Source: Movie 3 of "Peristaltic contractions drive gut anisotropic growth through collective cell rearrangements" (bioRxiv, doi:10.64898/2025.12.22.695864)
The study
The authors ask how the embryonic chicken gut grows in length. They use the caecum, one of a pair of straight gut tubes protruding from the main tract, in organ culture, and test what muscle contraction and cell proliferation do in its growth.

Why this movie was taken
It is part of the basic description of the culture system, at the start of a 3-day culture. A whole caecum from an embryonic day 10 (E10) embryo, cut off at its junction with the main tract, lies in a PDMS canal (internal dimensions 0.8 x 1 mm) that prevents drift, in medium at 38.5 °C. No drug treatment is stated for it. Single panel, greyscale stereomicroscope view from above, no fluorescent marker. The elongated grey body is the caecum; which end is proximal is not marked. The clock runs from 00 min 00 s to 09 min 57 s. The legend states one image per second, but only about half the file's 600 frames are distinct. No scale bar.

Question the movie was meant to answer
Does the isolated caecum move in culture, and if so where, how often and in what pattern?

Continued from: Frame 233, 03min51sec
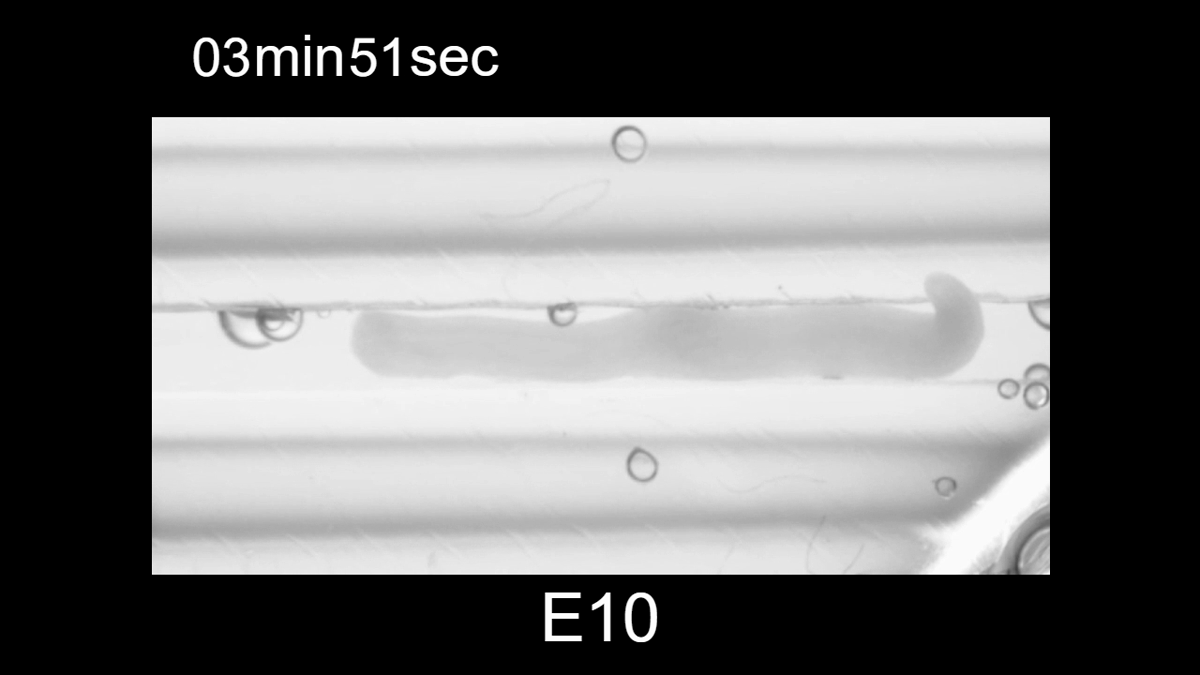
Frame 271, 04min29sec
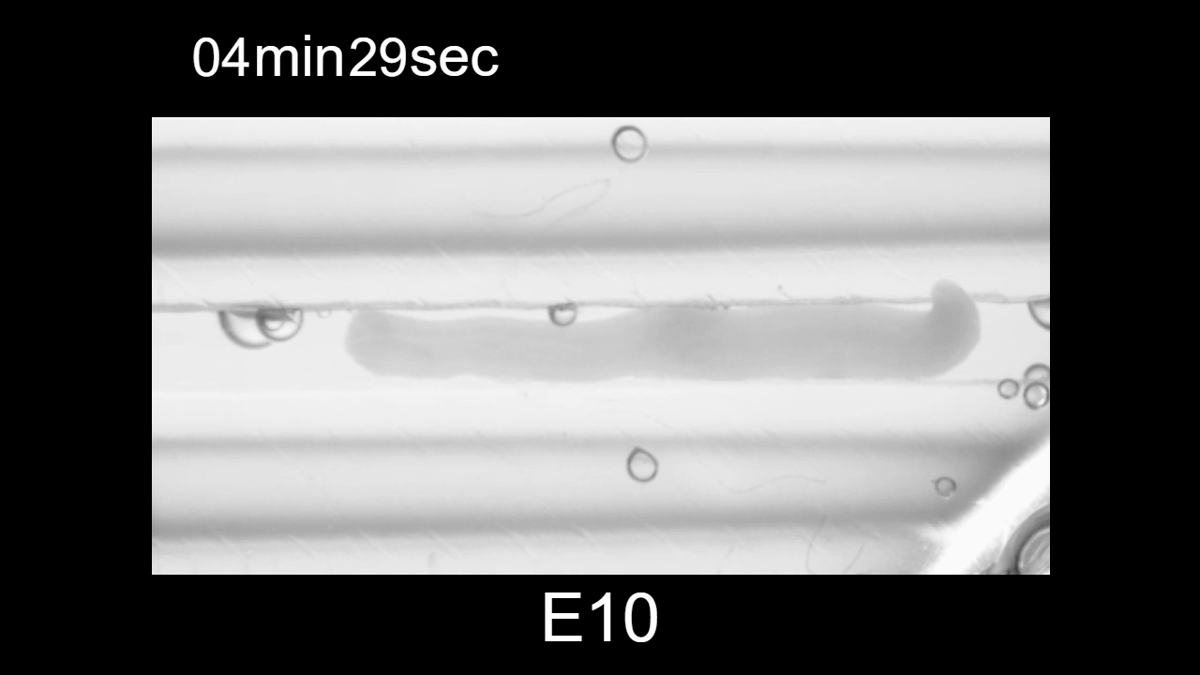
The caecum finishes one wave, rests briefly, then starts another from the uncurled end. The ring from the base of the curl continues toward mid-length, opens the gap beside the band at about 03:57, and fades there by about 04:10. Like every back-running wave so far, it fails to enter the thinner half. By 04:04 the tip has relaxed from a hook to a shorter, blunter knob, and the bend fills and darkens as tissue or fluid returns. The notch behind the curl lengthens slightly, but no new ring forms there.

For about 15 seconds no wave is visible in either half. At about 04:25 a ring starts at the uncurled end, which moves outward by about 1.2% of organ length and tapers, and by 04:29 the narrowing has moved about 15% of the way along. The curled end barely moves, so this is local squeezing and not sliding. It comes about 64 seconds after that site's previous start. Its intervals of 52, 80, 30 and now 64 seconds show repeated but irregular firing.

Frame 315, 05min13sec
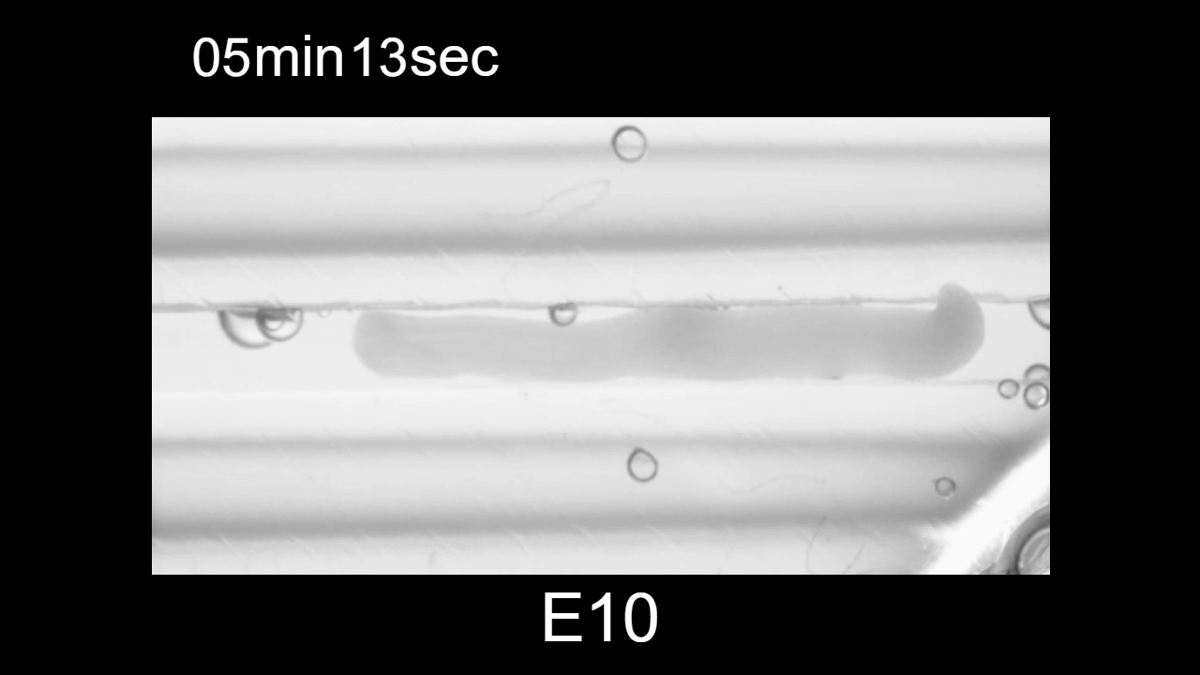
A single wave now crosses the whole caecum. The ring that started at the uncurled end runs through the thinner half, crosses the mid-length band at about 04:45, opens the gap on its curled-end side by 04:56, and reaches the tube behind the curl by 05:09 to 05:13. The organ was not quiet before that gap appeared, because the wave was already on its way. It moves at about 2% of organ length per second in the thinner half and slows to about 1.3% in the thicker half, perhaps because more tissue must be squeezed or because excitation spreads more slowly there.

Two earlier waves from this end died at the band soon after a back-running ring had passed. This time the band had been undisturbed for about half a minute, which supports a need for recovery.

As the ring nears the curl, the bend is pushed outward by just under 1% of organ length, consistent with tissue or fluid moving ahead of it. The uncurled end has by then drawn back, so the two ends move at different times and the tube is not simply sliding. The tip is still a blunt knob, so the wave has not visibly reached it.

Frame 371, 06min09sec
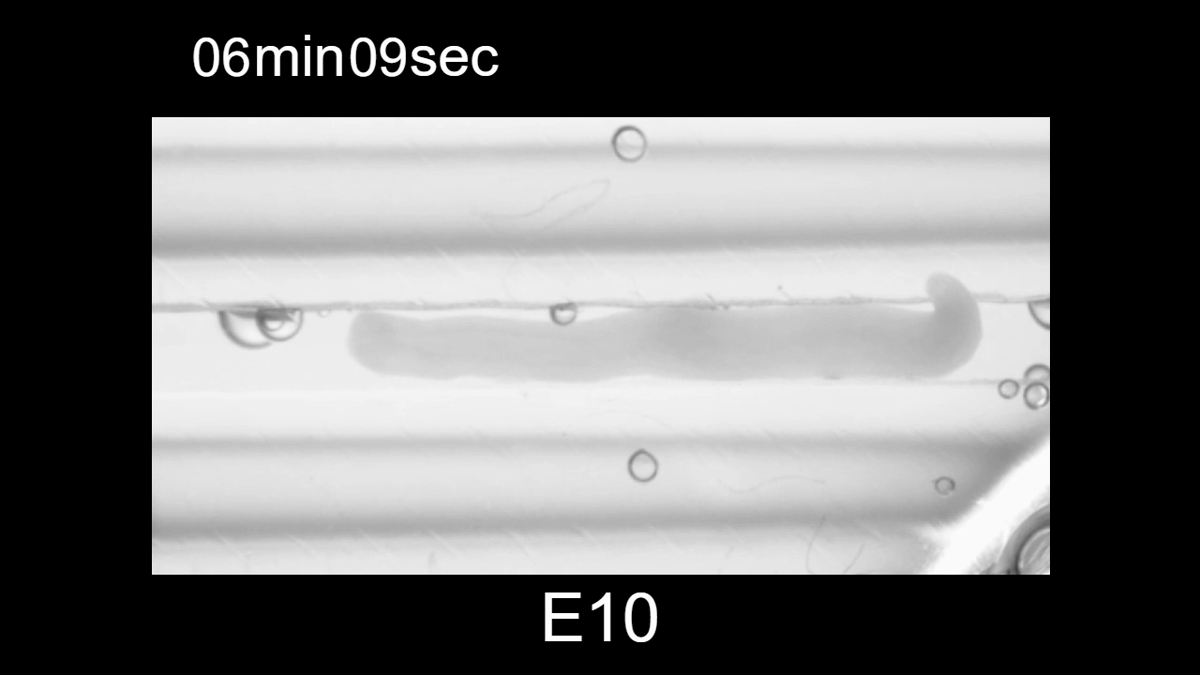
The full-length wave reaches the curl, and the base of the curl then fires back. The ring arrives at the bend at about 05:23, roughly 58 seconds after leaving the uncurled end, and the knob is pushed farther over the wall. From about 05:30 the tip is squeezed into a paler, thinner hook, plain by 05:41.

At about 05:33 a new ring leaves the base of the curl toward mid-length, and a second follows from about 05:44. The first moves at about 1.2% of organ length per second, slower than the early waves. It opens the gap beside the band at about 06:00 and fades there by 06:08. The second is still midway along the thicker half at 06:09. As at 02:17, back-running waves began soon after a wave from the uncurled end reached the curl, so its arrival may trigger this site. Two cases cannot exclude coincidence, and starts near 03:04 and 03:36 had no such arrival.

At about 06:08 the uncurled end starts another ring and is pushed outward by about 1% of organ length. The organ now has separate waves running toward mid-length from both ends.

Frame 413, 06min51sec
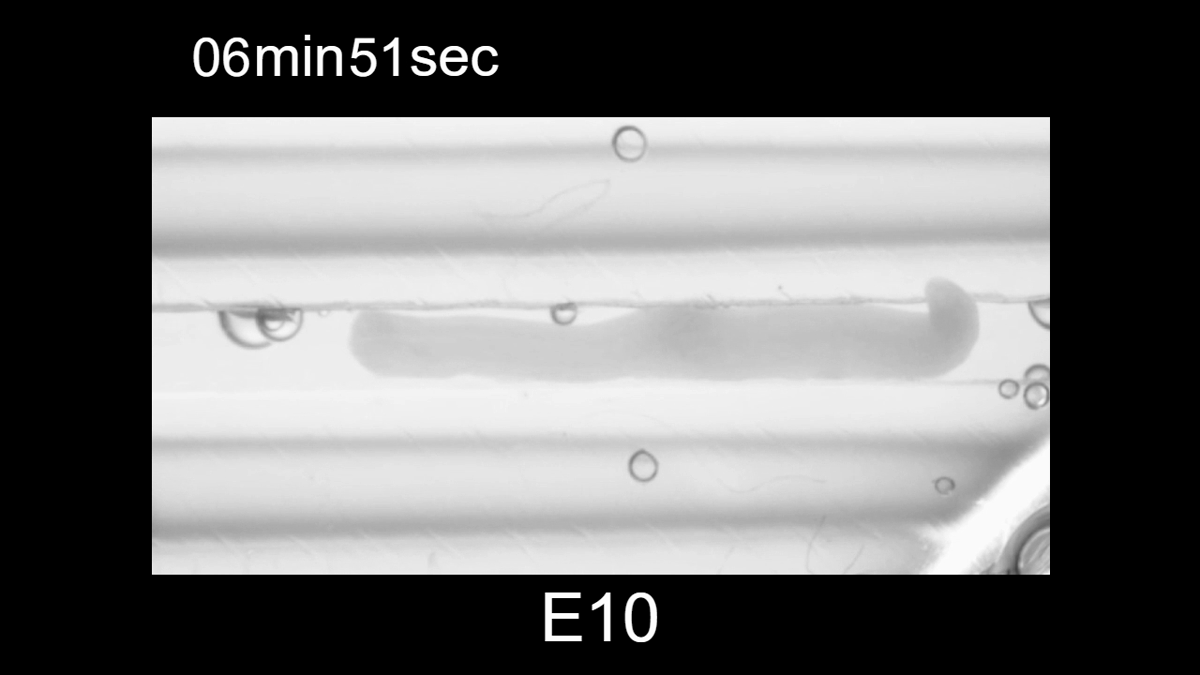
The caecum's waves become weaker and shorter in range. The second back-running ring fades soon after 06:09, before reaching the mid-length band. The ring from the uncurled end stops at the band at about 06:25. At about 06:19 a new contraction starts roughly three-quarters of the way along, somewhat nearer mid-length than before, but it runs only toward the curl. It narrows the tube behind the bend at about 06:30, reaches the bend by about 06:41, and moves at only about 0.7% of organ length per second. It gives no branch toward mid-length, where a ring had passed shortly before.

The uncurled end fires again at about 06:35, only 27 seconds after its previous start. This ring crosses the thinner half and fades beside the band at about 06:51. The end moves outward by about 1% of organ length and is drawing back by the end of the interval. The outer bend draws in by about 0.8% after 06:38, as the slow contraction enters the curl.

The tip remains a short knob, rising only slightly. Lower excitability, cooling or fatigue could each shorten the range of these waves.

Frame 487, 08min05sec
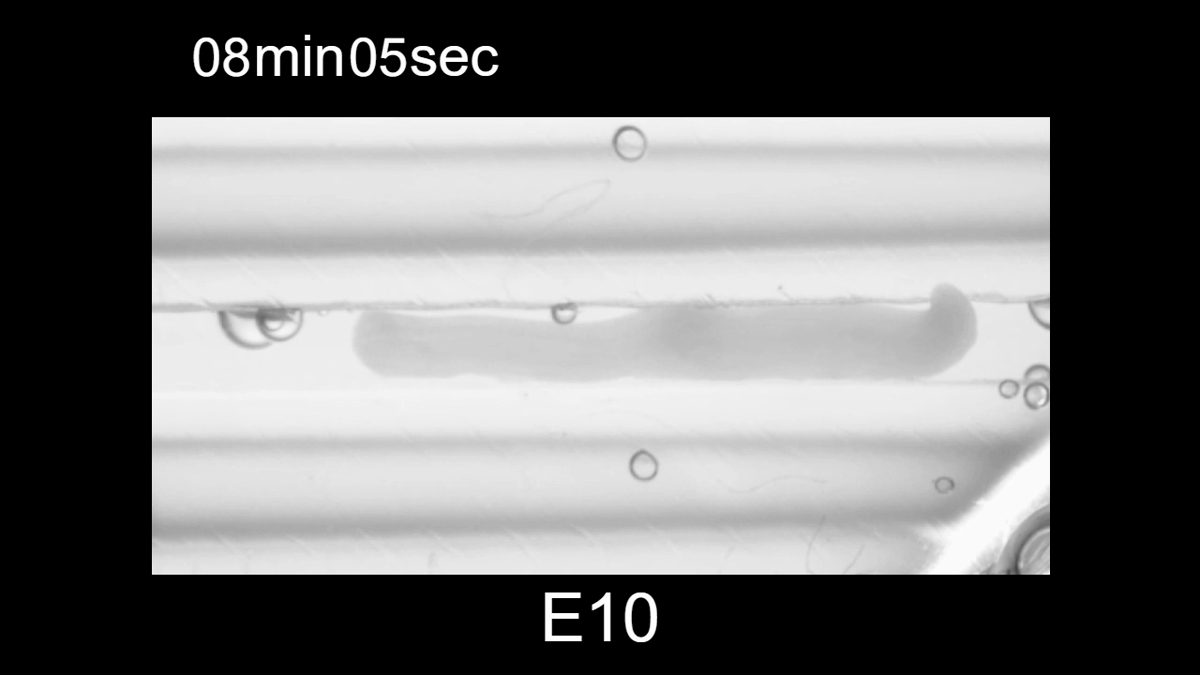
The thicker half of the caecum falls quiet while the uncurled end keeps firing. The last tipward contraction finishes at about 06:55, when the tip rises briefly over the wall, and the knob then slowly lowers and rounds as tension relaxes. After that no ring forms behind the curl or beside the mid-length band on its curled side, in the longest pause so far for that half.

At about 07:30 a ring starts at the uncurled end and pushes it outward by just over 1% of organ length. It runs through the thinner half and fades within the mid-length band at about 07:50. No back-running wave had passed the band for well over a minute, so incomplete recovery cannot easily explain this failure. The junction between thin and thick parts may simply pass weak waves poorly, or the thicker half may have become less excitable.

The wedge beside the bend persists through the pause, so it is probably the present resting shape of the curl. The mid-length band also persists with its muscle at rest, which fits fixed anatomy.

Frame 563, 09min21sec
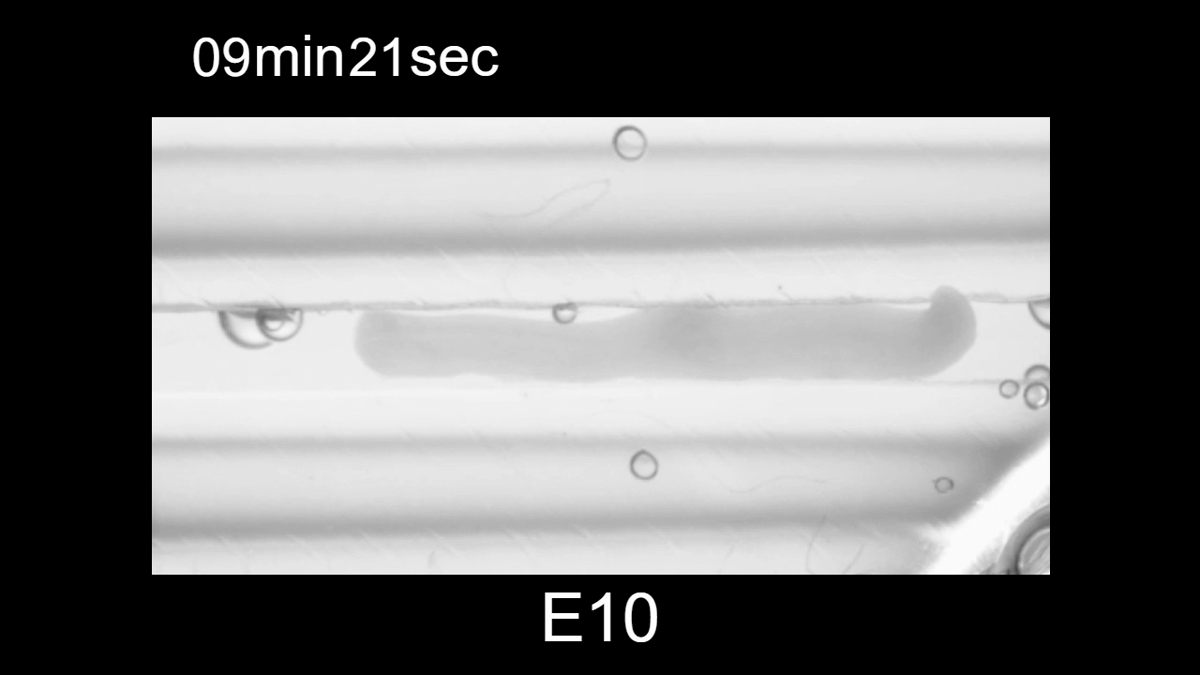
The uncurled end of the caecum starts one more wave while the thicker half stays silent. At about 08:07 a ring forms there, pushing the end outward by about 1.3% of organ length, and it runs about a third of the way along by 08:17. Meanwhile, at about 08:15, a short stretch just before the mid-length band also narrows, and the two contractions merge and vanish. This second narrowing probably began locally, since nothing was seen travelling to it, so muscle here may also start contractions. In other caeca every region contracts on its own once separated from its neighbours (PMC11903454).

The start comes 37 seconds after the previous one, so the site's timing is still irregular. The outer bend does not follow the end's movement, so this is local squeezing and not sliding. Nothing passes into the thicker half.

After about 08:20 no ring is visible anywhere. The uncurled end settles back and the knob lowers slightly, consistent with residual muscle tension fading. The thicker half has been without a clear contraction for nearly two and a half minutes. Intermittent firing, cooling or fatigue could all explain the pause.

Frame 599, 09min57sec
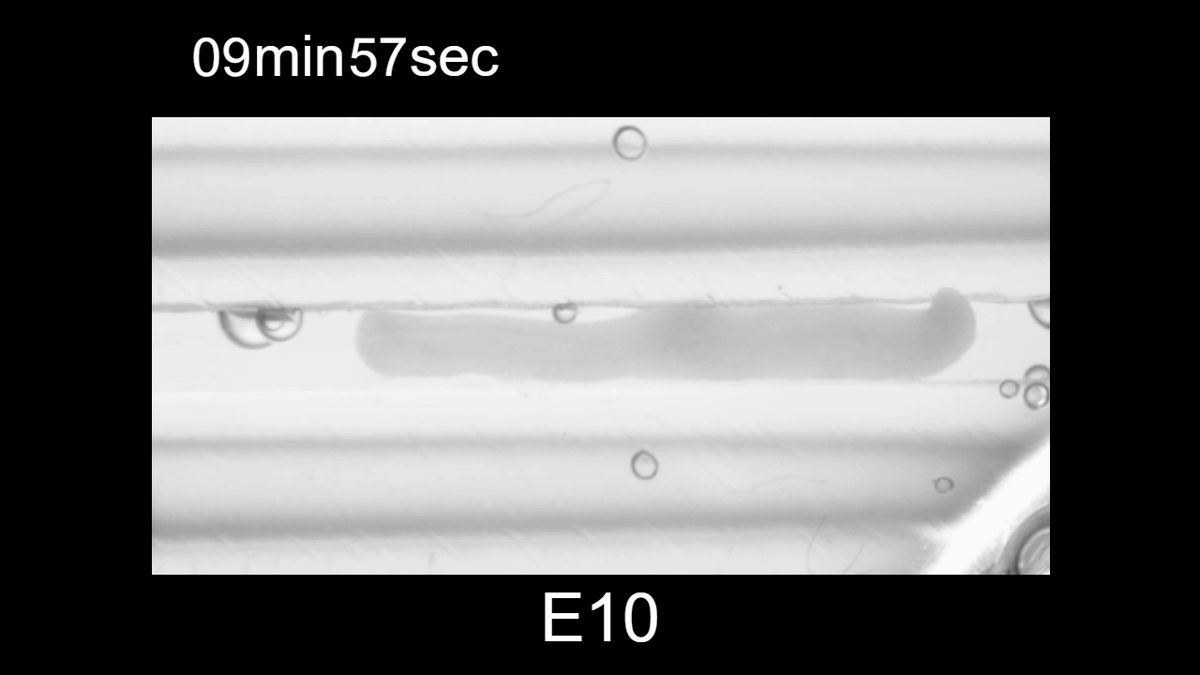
The caecum's muscle stays relaxed to the end of the recording. No ring forms in either half, the tip remains a blunt knob, and both ends creep inward by only about 0.2% of organ length combined. The thicker half has now been without a contraction for about three minutes and the thinner half for about 100 seconds. Both sites may fire in irregular bouts, or cooling or fatigue may have lowered excitability throughout. In a related study, caeca were held for 2 to 4 hours until irregular movements subsided (PMC11903454), so unsteady firing early in culture is not surprising.

Taken together, the isolated caecum makes travelling contractions without the main tract. Nine rings start at the uncurled end and run toward the curl, but only three pass mid-length. Eight start at or near the base of the curl; seven run back toward mid-length and none enters the thinner half. The wave travel is visible. The muscle's independence from nerves is not tested here, nor is any effect on growth.

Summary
The isolated E10 caecum makes brief travelling contractions, probably of circular muscle: a ring narrows the tube by roughly 7 to 10%, pales it, moves along and relaxes. In embryonic chick gut such waves depend on calcium, and up to E9 they are unaffected by tetrodotoxin (PMC5319669); neither calcium nor nerves were examined here. Each ring displaces tissue or luminal fluid, so the ends move outward and back by about 1 to 2% of organ length.

Rings start at both ends. The uncurled, thinner end fires at 00:39, 01:31, 02:51, 03:21, 04:25, 06:08, 06:35, 07:30 and 08:07. The first fades just behind the curl, the second and fifth reach it, and the rest stop at or before the mid-length band. At or near the base of the curl, contractions start at about 02:17, 02:26, 02:35, 03:04, 03:36, 05:33, 05:44 and 06:19. All but the last run back toward mid-length; six end at the band and the seventh fades before it. The last runs only into the curl. The tip is squeezed into a hook at about 02:37, 03:47 and 05:35. The thicker half is quiet after about 06:55 and the whole organ after about 08:20. The caecum ends about 1% shorter than it began, so the movements leave no lengthening.

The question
The movie shows clearly that the caecum moves without the main tract, and that the movement is peristaltic. Rings can be followed along the tube, for example from the uncurled end at 04:25 to the curl at 05:23, and from the curl at 03:07 back to mid-length at 03:32. They usually travel at about 1.2 to 2% of organ length per second, more slowly near the tip. The uncurled end fires nine times in ten minutes at intervals of 27 to 103 seconds. The base of the curl fires in bursts 9 to 13 seconds apart or singly about 30 seconds apart. Direction is therefore mixed: from both ends toward the middle, with three waves passing through it toward the curl. The cut end is not marked, but the thicker half is distal in other caeca (PMC11903454), so the curl is probably the blind tip and the full-length waves probably run proximal to distal.

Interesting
1. The middle starts almost no waves and stops most of them. In other caeca separated from the main tract, starting sites also concentrate at the two ends, while middle regions have a slower rhythm that is normally suppressed (PMC11903454). The band is where thin and thick parts join, so it may conduct poorly or be refractory after recent waves. My confidence that waves stop there is high, in the cause low. Calcium imaging across the band, with timed stimulation of one end, would test it.

2. Back-running waves from the curl begin as a wave from the other end arrives, near 02:17, or about 10 seconds later, near 05:33. Arrival may trigger the distal site. My confidence is low, because there are only two cases and other starts had no arrival. Removing the uncurled end, or pacing it, would test it.

3. The tip bends into a hook instead of narrowing evenly. Muscle may be more active on the inner side of the curve, or the canal wall may act as a pivot. My confidence in the bending is high, in its cause low. Filming without a canal and staining smooth muscle actin in sections would separate these.

